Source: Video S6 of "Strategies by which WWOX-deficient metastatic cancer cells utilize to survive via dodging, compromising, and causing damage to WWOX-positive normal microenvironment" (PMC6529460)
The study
The authors seed two cell populations on opposite sides of a culture-insert, remove the insert to leave a cell-free gap of about 500 µm, and film how cells with and without the tumour suppressor WWOX move and behave when they face each other.

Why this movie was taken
To test the role of the secreted cytokine MIF (macrophage migration inhibitory factor). WWOX-negative human breast cancer MDA-MB-231 cells are on the left and WWOX-positive mouse L929 fibroblasts on the right, with anti-MIF antibody (1 µg/ml) added to the coculture. Single panel, greyscale transmitted light, no fluorescent marker. Cells were kept at 37 °C with 5% CO2; the serum level for this movie is not stated. The legend gives one frame per 10 min, but the printed clock appears to run from about 0 to 1845 min over 124 frames, about 15 min per frame (its last reading is partly illegible). Scale bar 200 µm.

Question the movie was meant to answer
With MIF blocked, how do the cells on each side move, singly or as a group and in which direction, and what happens if the two populations come near each other?

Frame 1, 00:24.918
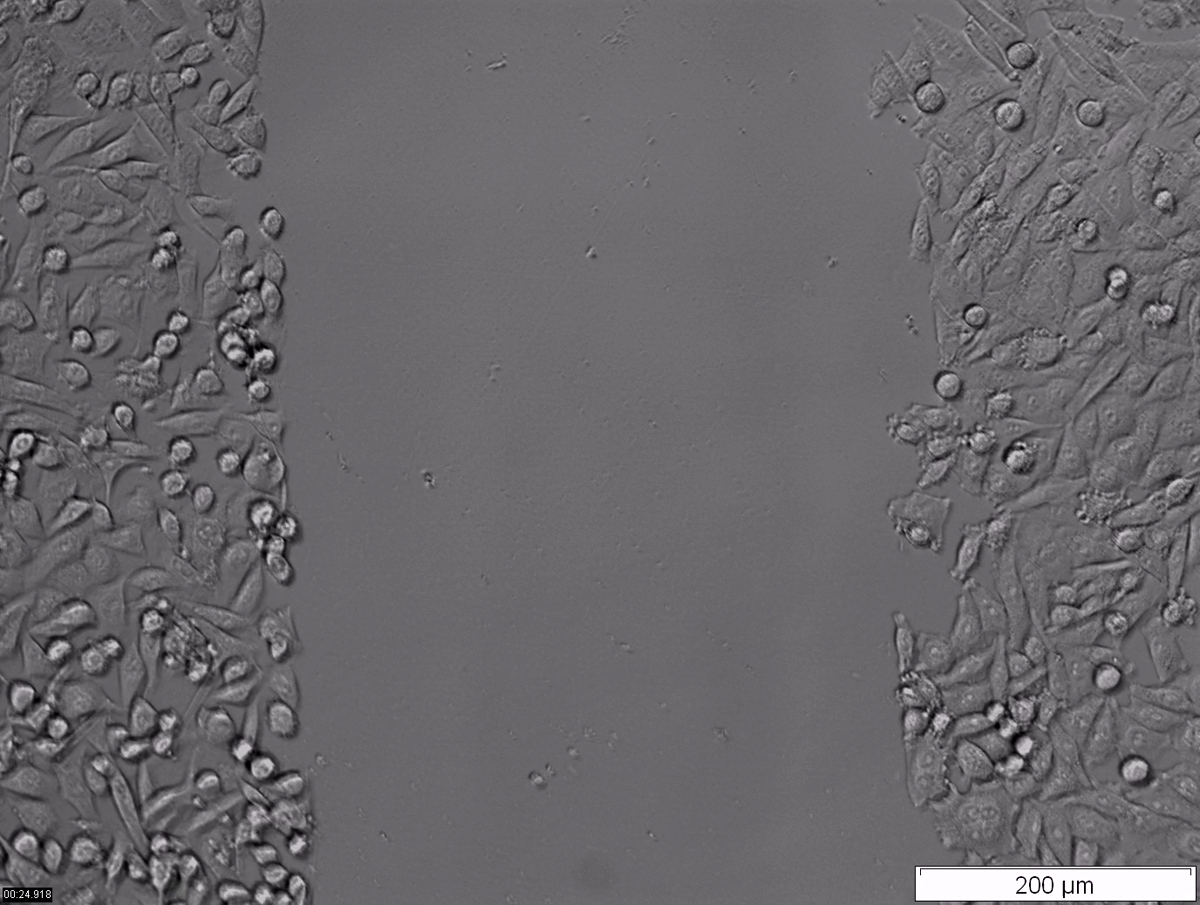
Two populations that differ in the tumour suppressor WWOX face each other across bare substrate, and at this first time point neither has invaded it. On the left are WWOX-negative MDA-MB-231 cells, a mesenchymal breast cancer line known from other work to have weak cell-cell adhesion and to migrate largely as individuals. On the right are WWOX-positive L929 fibroblasts. Removing the insert gives both edges free space: cells there normally extend actin-driven lamellipodia, grip the substrate through integrins and crawl outward. Too far apart to touch, they can influence each other only through the shared medium. MIF is one such secreted signal, known to act through CD74 and chemokine receptors on motility and survival. With antibody meant to neutralise it, the experiment asks whether direction, group movement and the response to an approaching neighbour depend on MIF.

Both margins still largely follow the insert wall, about 450 µm apart, with no obvious broad protrusions into the gap. The cancer cells form a loose mix of flat spindle or polygonal cells and many rounded ones, which could be dividing, incompletely spread or dying. The fibroblasts are mostly well spread and more closely packed, so they start as a more continuous sheet, though with a notched edge and some rounded or granular cells.

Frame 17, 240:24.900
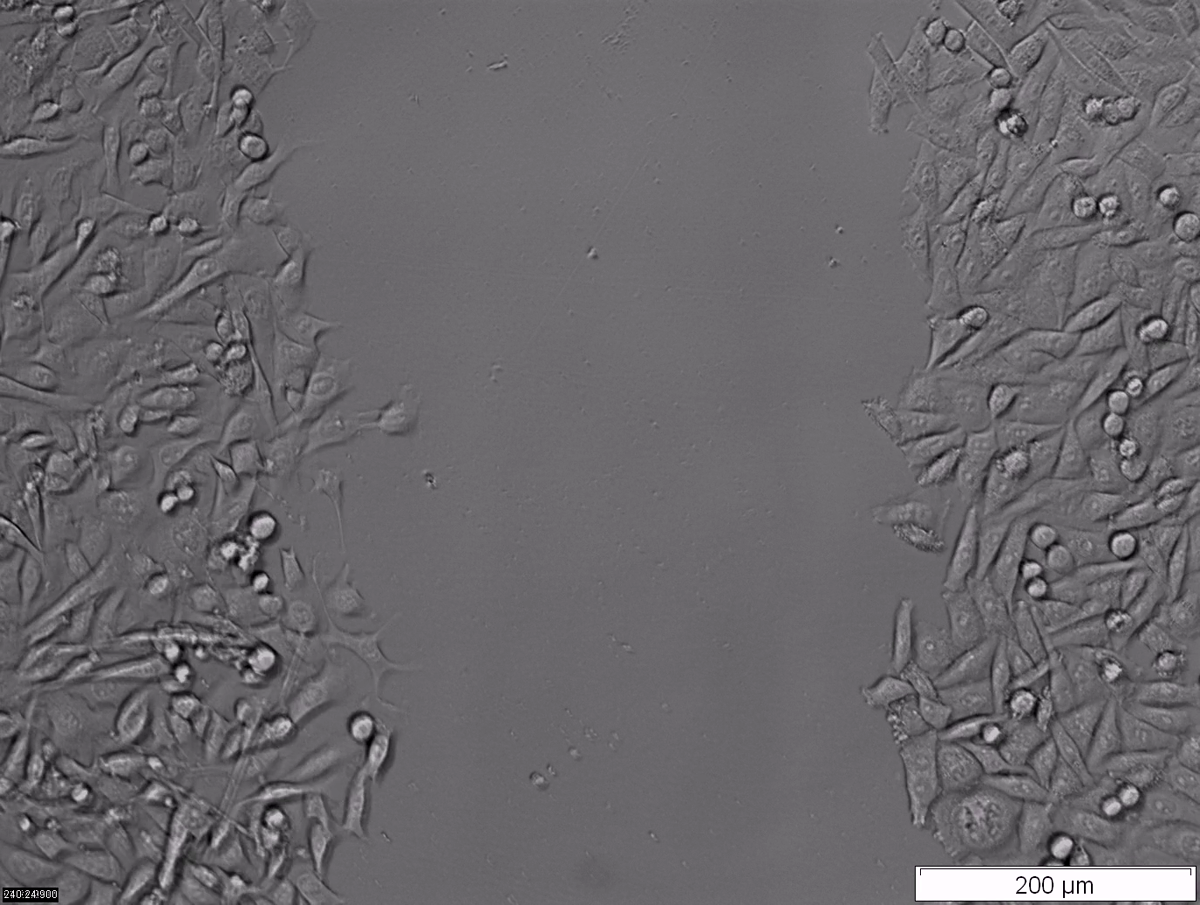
The WWOX-negative cancer cells first finish attaching, then start to invade the gap, while the WWOX-positive fibroblasts mostly hold their edge. Within about the first 45 min, many rounded cancer cells flatten, so most of those noted earlier were incompletely spread rather than dividing or dying. Only from about 2 h does their front loosen. Edge cells push out flat lamellipodia and thin processes, and the foremost reach about 90 µm beyond the old margin. They go unevenly, some separated by bare substrate and trailing thin tails, which fits weak adhesion and individual crawling. Free space could by itself bias them outward, so this need not be attraction to the fibroblasts.

The fibroblasts advance only 10–20 µm at a few points and remain a packed sheet. Rounded cells there include one that becomes a pair, consistent with division, so the sheet is proliferating but hardly migrating. The populations are still about 320 µm apart at their closest. Without an untreated comparison here, none of this can be assigned to MIF blockade.

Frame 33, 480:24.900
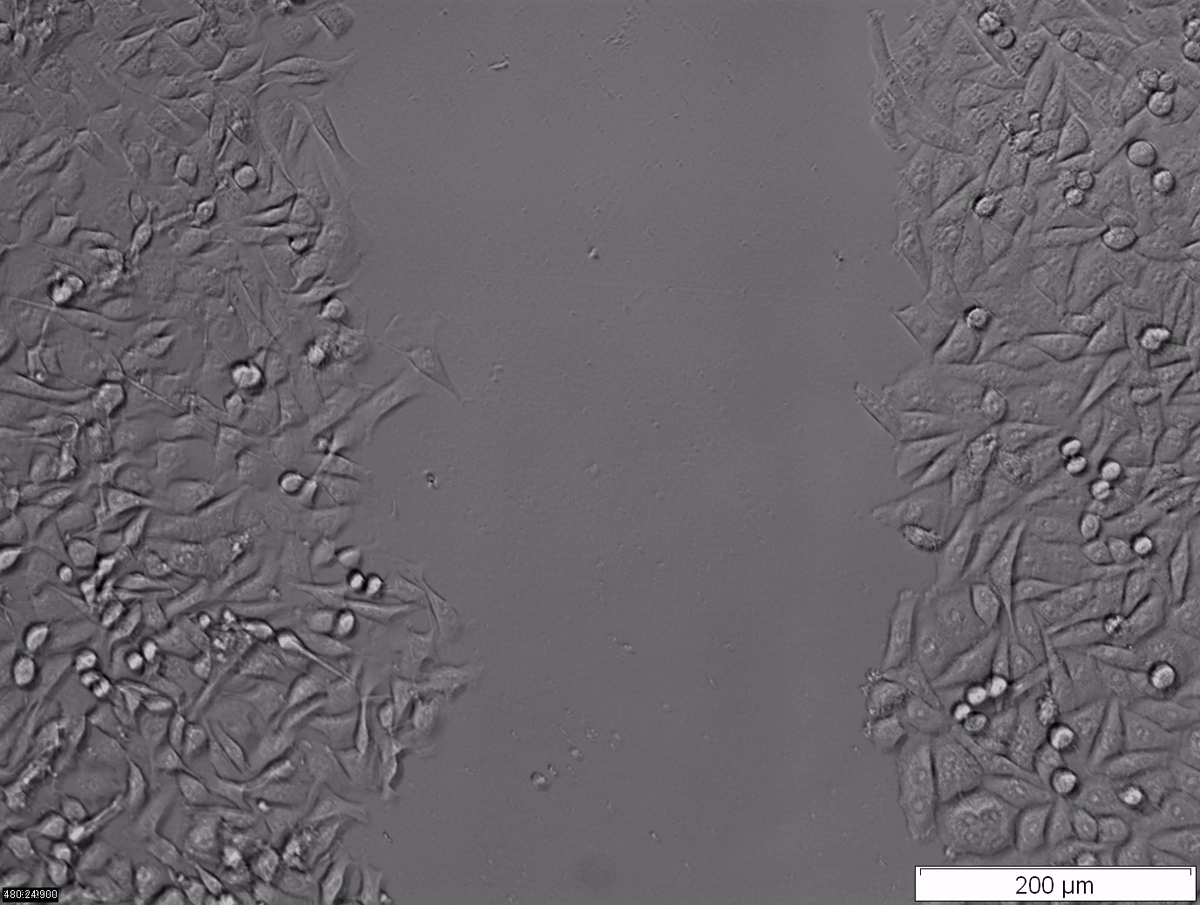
The WWOX-negative cancer cells keep invading, now as a loose but mostly continuous front, while the WWOX-positive fibroblasts hold their edge. The leading cancer cells hardly gain ground in the first two hours, then advance, ending about 30–50 µm further. Cells behind fill the spaces between leaders, so no cell breaks away. This tempers the earlier reading of individual crawling: cells still extend, retract and change neighbours independently, but crowding from behind and open space ahead probably carry them forward together.

One elongated cell at the front rounds into a bright pair, consistent with division, and the edge there is later occupied by spread cells. Mitotic rounding briefly suspends crawling, so division adds cells but may interrupt local advance.

Among the fibroblasts, rounded pairs and clusters keep appearing without outward movement, so proliferation alone is not pushing the sheet out. The populations remain about 270 µm apart, with no contact, and neither shows a clear response to the other.

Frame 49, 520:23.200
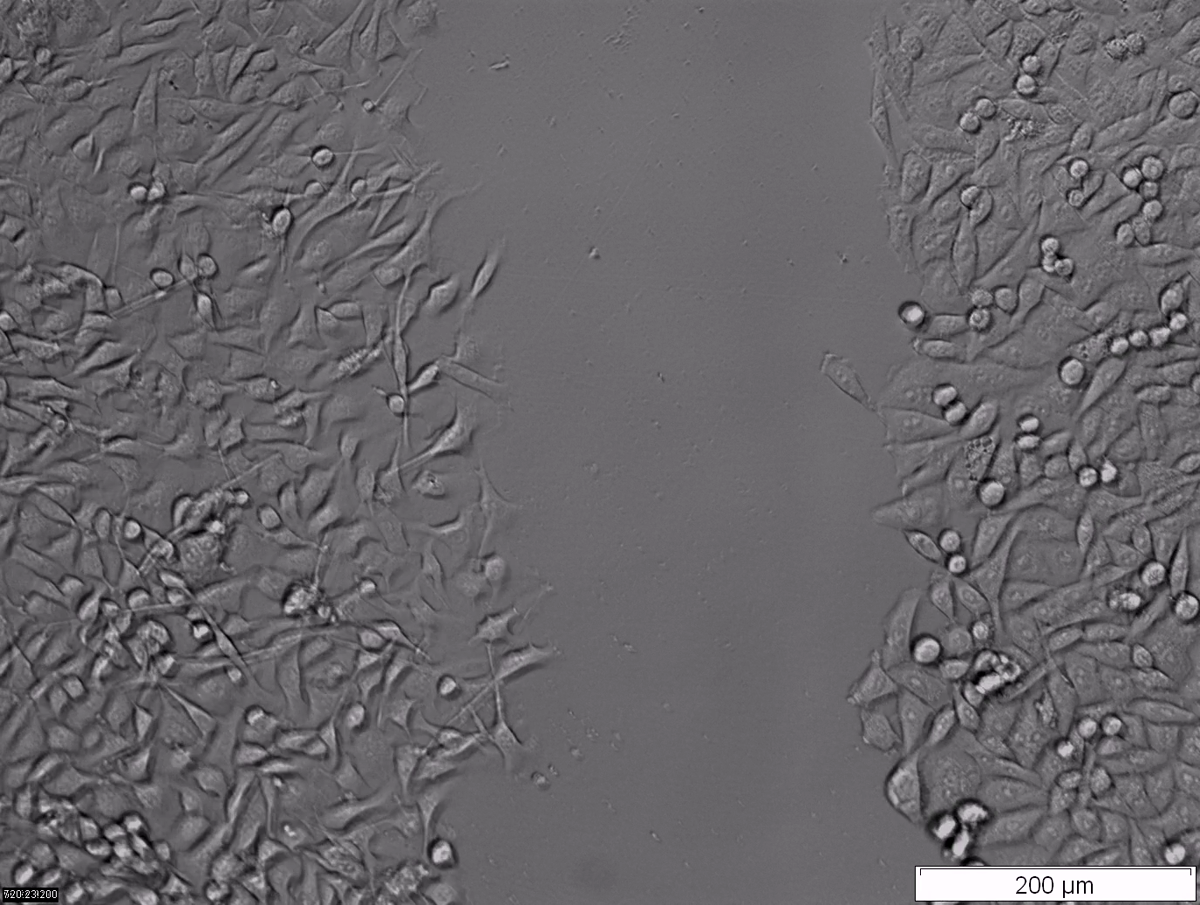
Over what the printed clock suggests is about 4 h (it appears to read 720, not 520 min), the WWOX-negative cancer cells keep invading while the WWOX-positive fibroblasts mostly divide in place. The cancer front gains about 50–65 µm along its whole length, so its upper part, which lags, keeps pace without catching up, and cells behind keep the sheet continuous. Leaders are now elongated and splayed, with bare substrate between some of them, so adhesion at the rim is probably weak even though the population advances together.

The fibroblast margin stays nearly fixed, except for one spindle cell that extends about 25 µm into the gap while its rear stays at the sheet. Rounded pairs multiply within the sheet. Near its lower edge, one very large flat cell rounds up, stays round for roughly 2 h, then is pinched into several lobes at once and becomes a cluster of about three bright bodies. This suggests delayed, multipolar division of a polyploid cell, although death by fragmentation is possible.

About 205 µm still separates the populations, with no clear attraction or repulsion.

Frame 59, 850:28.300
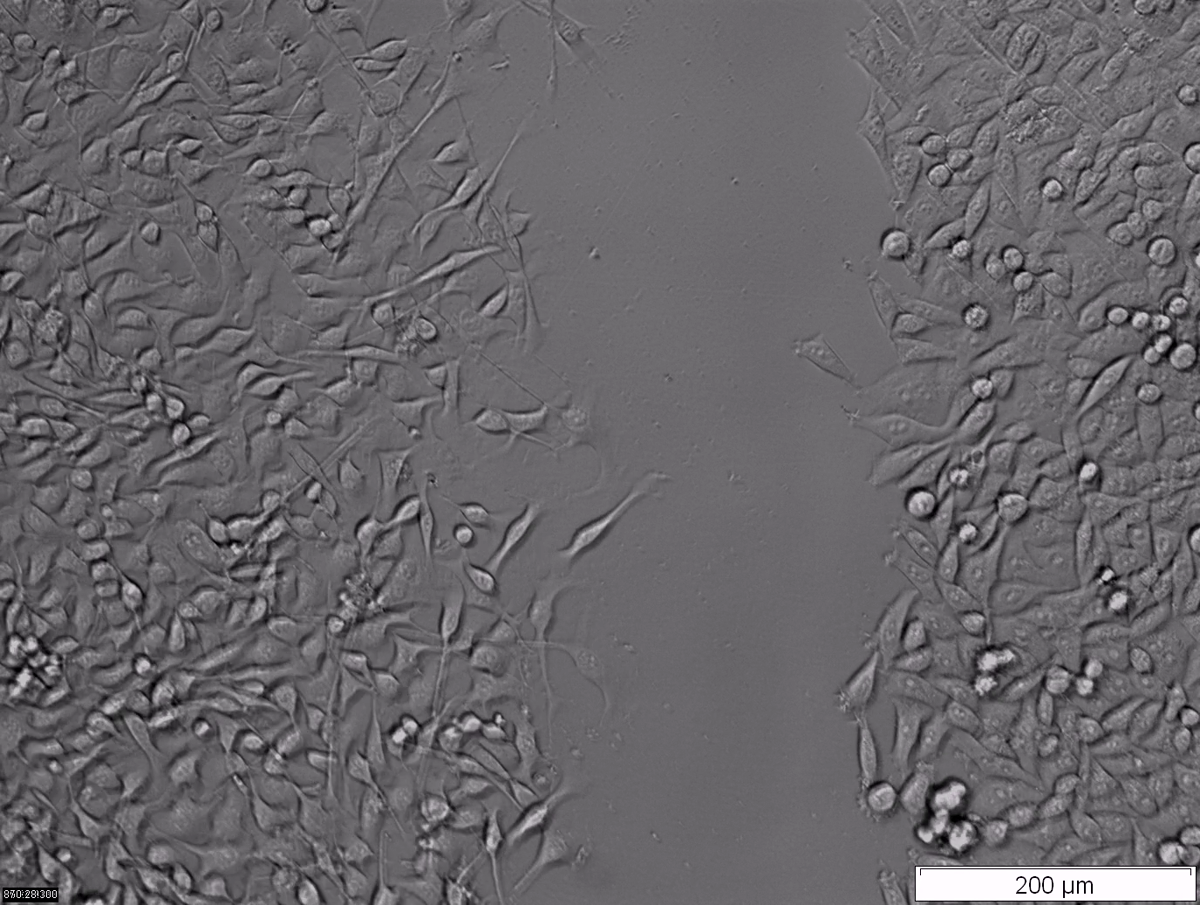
The WWOX-negative cancer cells move ahead faster, and their leaders begin to separate from the sheet. Over about 2.5 h (the clock appears to read 870, not 850 min), the foremost central cell gains about 100 µm, while most of the front gains 30–70 µm. That elongated cell points a long process into the gap and now seems to have bare substrate behind it, the first likely breakaway. Polarised crawling is evidently outpacing weak cohesion at the rim, while the population behind still advances as a loose body.

The WWOX-positive fibroblasts shift outward only about 10–20 µm in places. Their spindle-shaped scout creeps further but stays tethered by a thin tail, consistent with stronger cohesion. At their lower edge a second very large cell rounds for about an hour, is pinched into three or four lobes at once, and its daughters start to flatten, which is good evidence for multipolar division. The earlier cluster does worse: two of its three bodies come together again within about 45 min, as in failed cytokinesis, and none spreads. A third large cell rounds against it, so the bright cluster is now a mixture.

Roughly 140 µm separates the nearest cells. The fibroblasts do not retreat, and the cancer cells do not turn away.

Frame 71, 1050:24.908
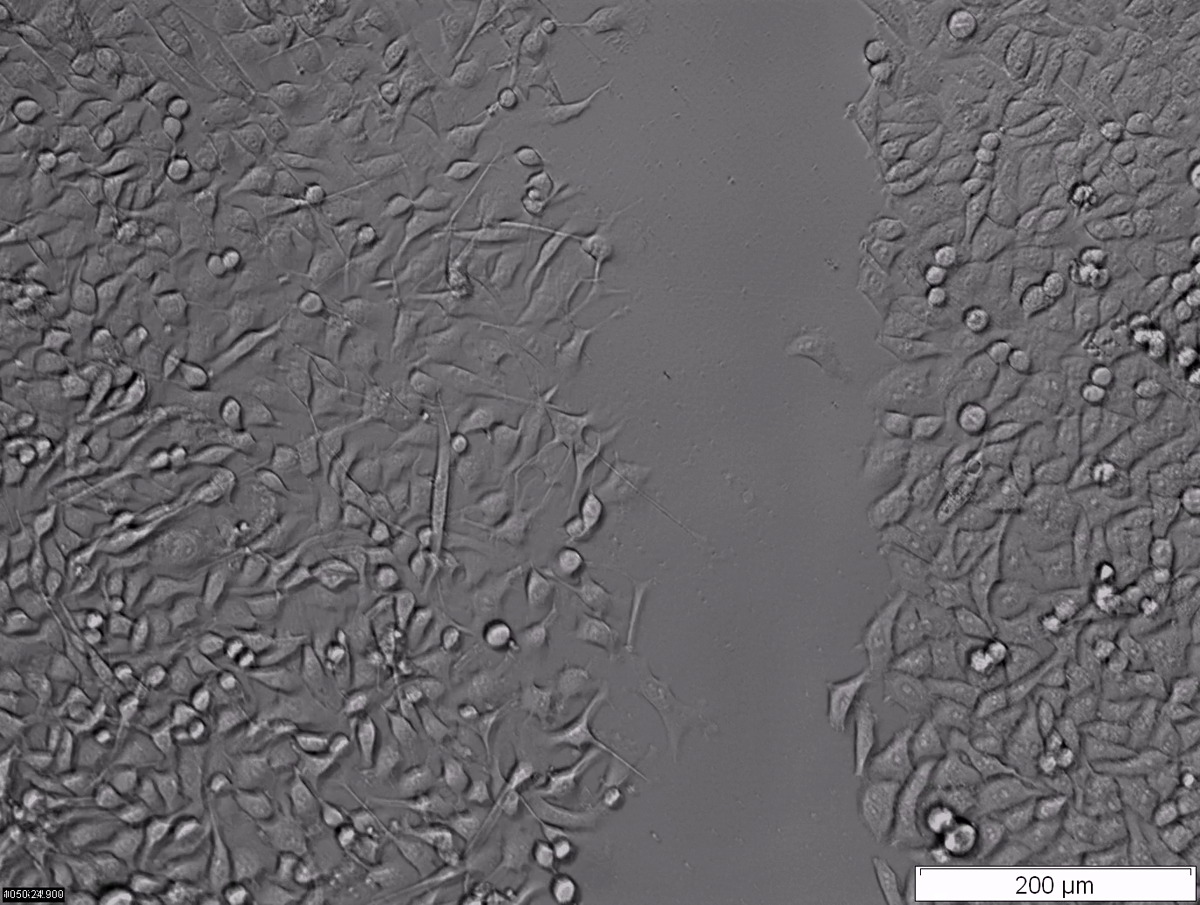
The WWOX-negative cancer cells close more of the gap over about 3 h, but their front stays largely collective. The likely breakaway I flagged earlier does not escape: within the first half hour or so its long process no longer reaches into the gap and the front there has fallen back, before other cells push forward again. Nearby, a front cell draws out a thin process some 80 µm long; when the cell moves, a fine strand stays ahead of the margin, probably a retraction fibre. Leadership therefore changes hands, as expected when cells form and retract protrusions independently under pressure from behind. The upper front gains about 50 µm. Lower down, one broad, extremely thin cell crawls steadily some 60 µm and is now the leader. Rounded cells and pairs suggest continuing division.

The WWOX-positive fibroblasts pack into a smoother edge without advancing as a sheet; their scout barely moves. In their bright cluster, the third large cell splits and its products flatten, whereas the older bodies stay rounded for hours, so stalled division or death remains possible for those.

The nearest cells are now about 100 µm apart, still without visible attraction or avoidance.

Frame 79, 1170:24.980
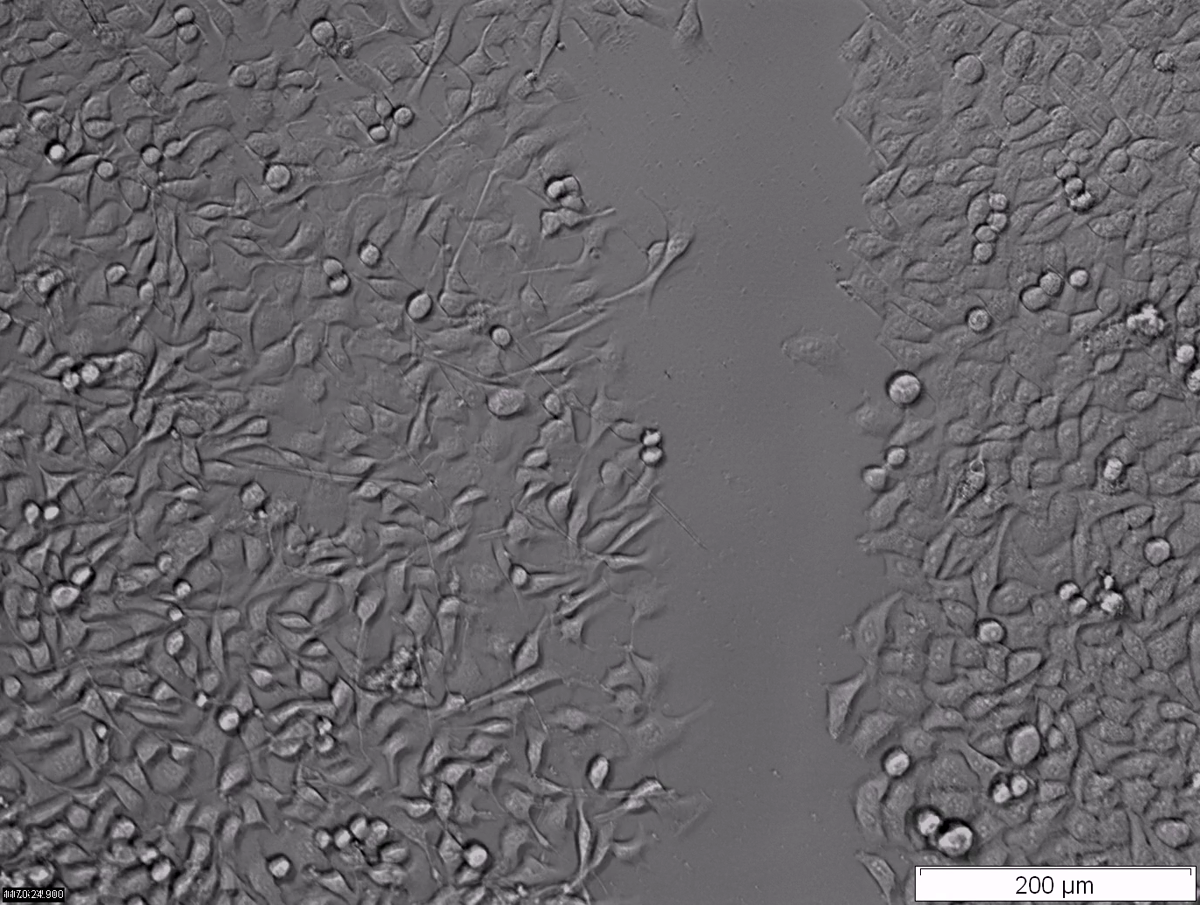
The WWOX-negative cancer front keeps advancing unevenly, because its leaders alternate between crawling and dividing. Over about 2 h the upper leader crawls fairly steadily some 50 µm, ending as a long, splayed cell with its rear still near the sheet, so it remains tethered. In the middle, a front cell crawls out along the thin strand already lying ahead of the margin, but within the last half hour the outermost cell body is lost there as a cell rounds and becomes a pair. The strand outlasts this, so it is older than the division and marks an earlier protrusion. This is clearer support for division briefly costing ground at the rim. The broad, thin cell lower down has nearly stalled, while cells below it catch up.

The WWOX-positive fibroblasts still hold their margin, and their scout barely moves. One edge cell rounds early, stays round for about an hour and becomes a pair that starts to respread, an ordinary mitosis. Just above it, a very large flat cell rounds up within the last half hour.

The nearest cells are now about 80 µm apart, with no visible turning toward or away.

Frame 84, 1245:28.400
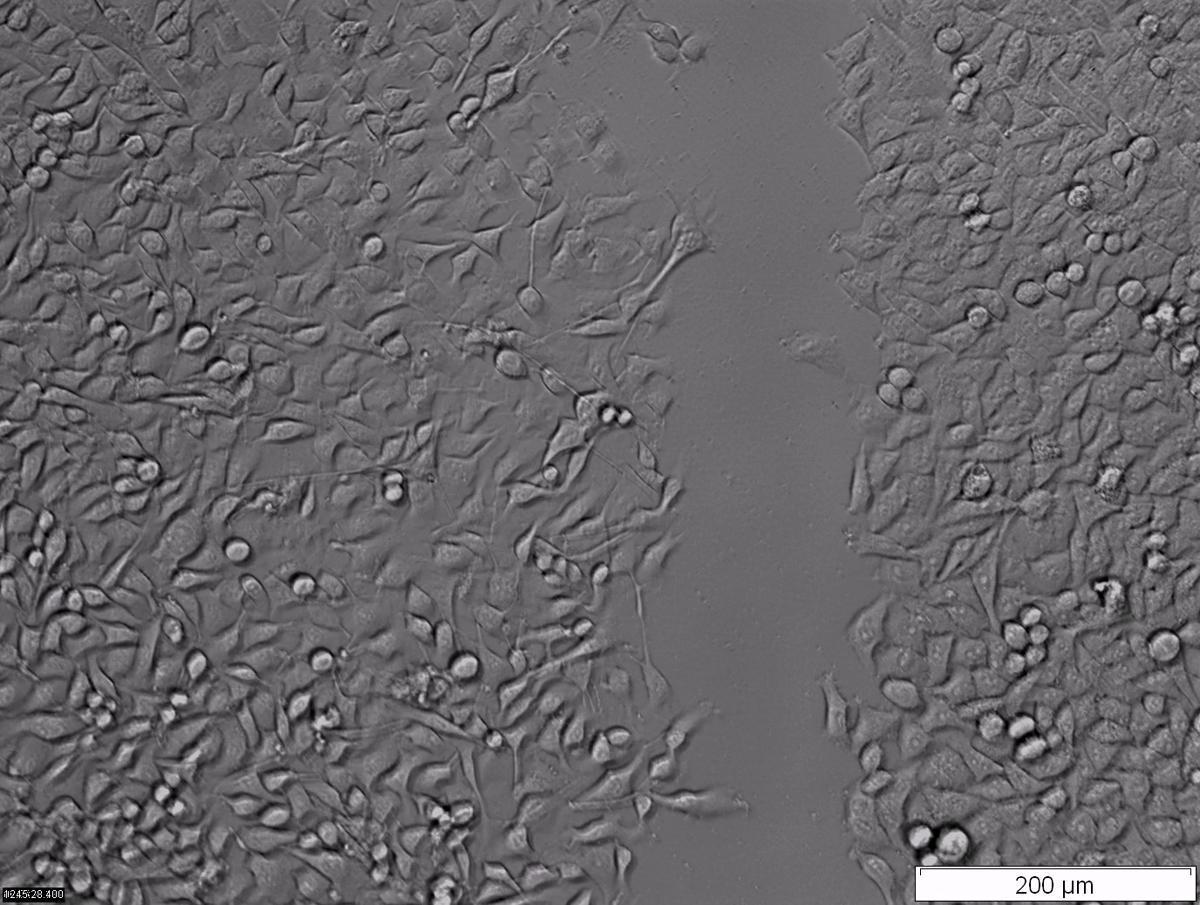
Both populations are dividing heavily, but only the WWOX-negative cancer cells turn their added cells into ground gained. The front pair from the last note flattens within about 30 min, and spread cells then reoccupy that edge and pass its old position, so division there only paused the advance. At the top of the gap, another front cell rounds up, becomes a pair and starts respreading within about an hour. Lower down, a tapered leader crawls about 25 µm further. The upper leader gains only about 10 µm as cells behind it flatten, so it looks less isolated.

Among the WWOX-positive fibroblasts, the large rounded edge cell resolves into three smooth bodies, strengthening the case for multipolar division of polyploid cells. A second large cell deeper in the sheet also seems to give way to several bodies. Smaller daughters respread within the margin, which stays put, as does the scout.

The nearest cells are now about 70 µm apart, still without visible attraction or avoidance.

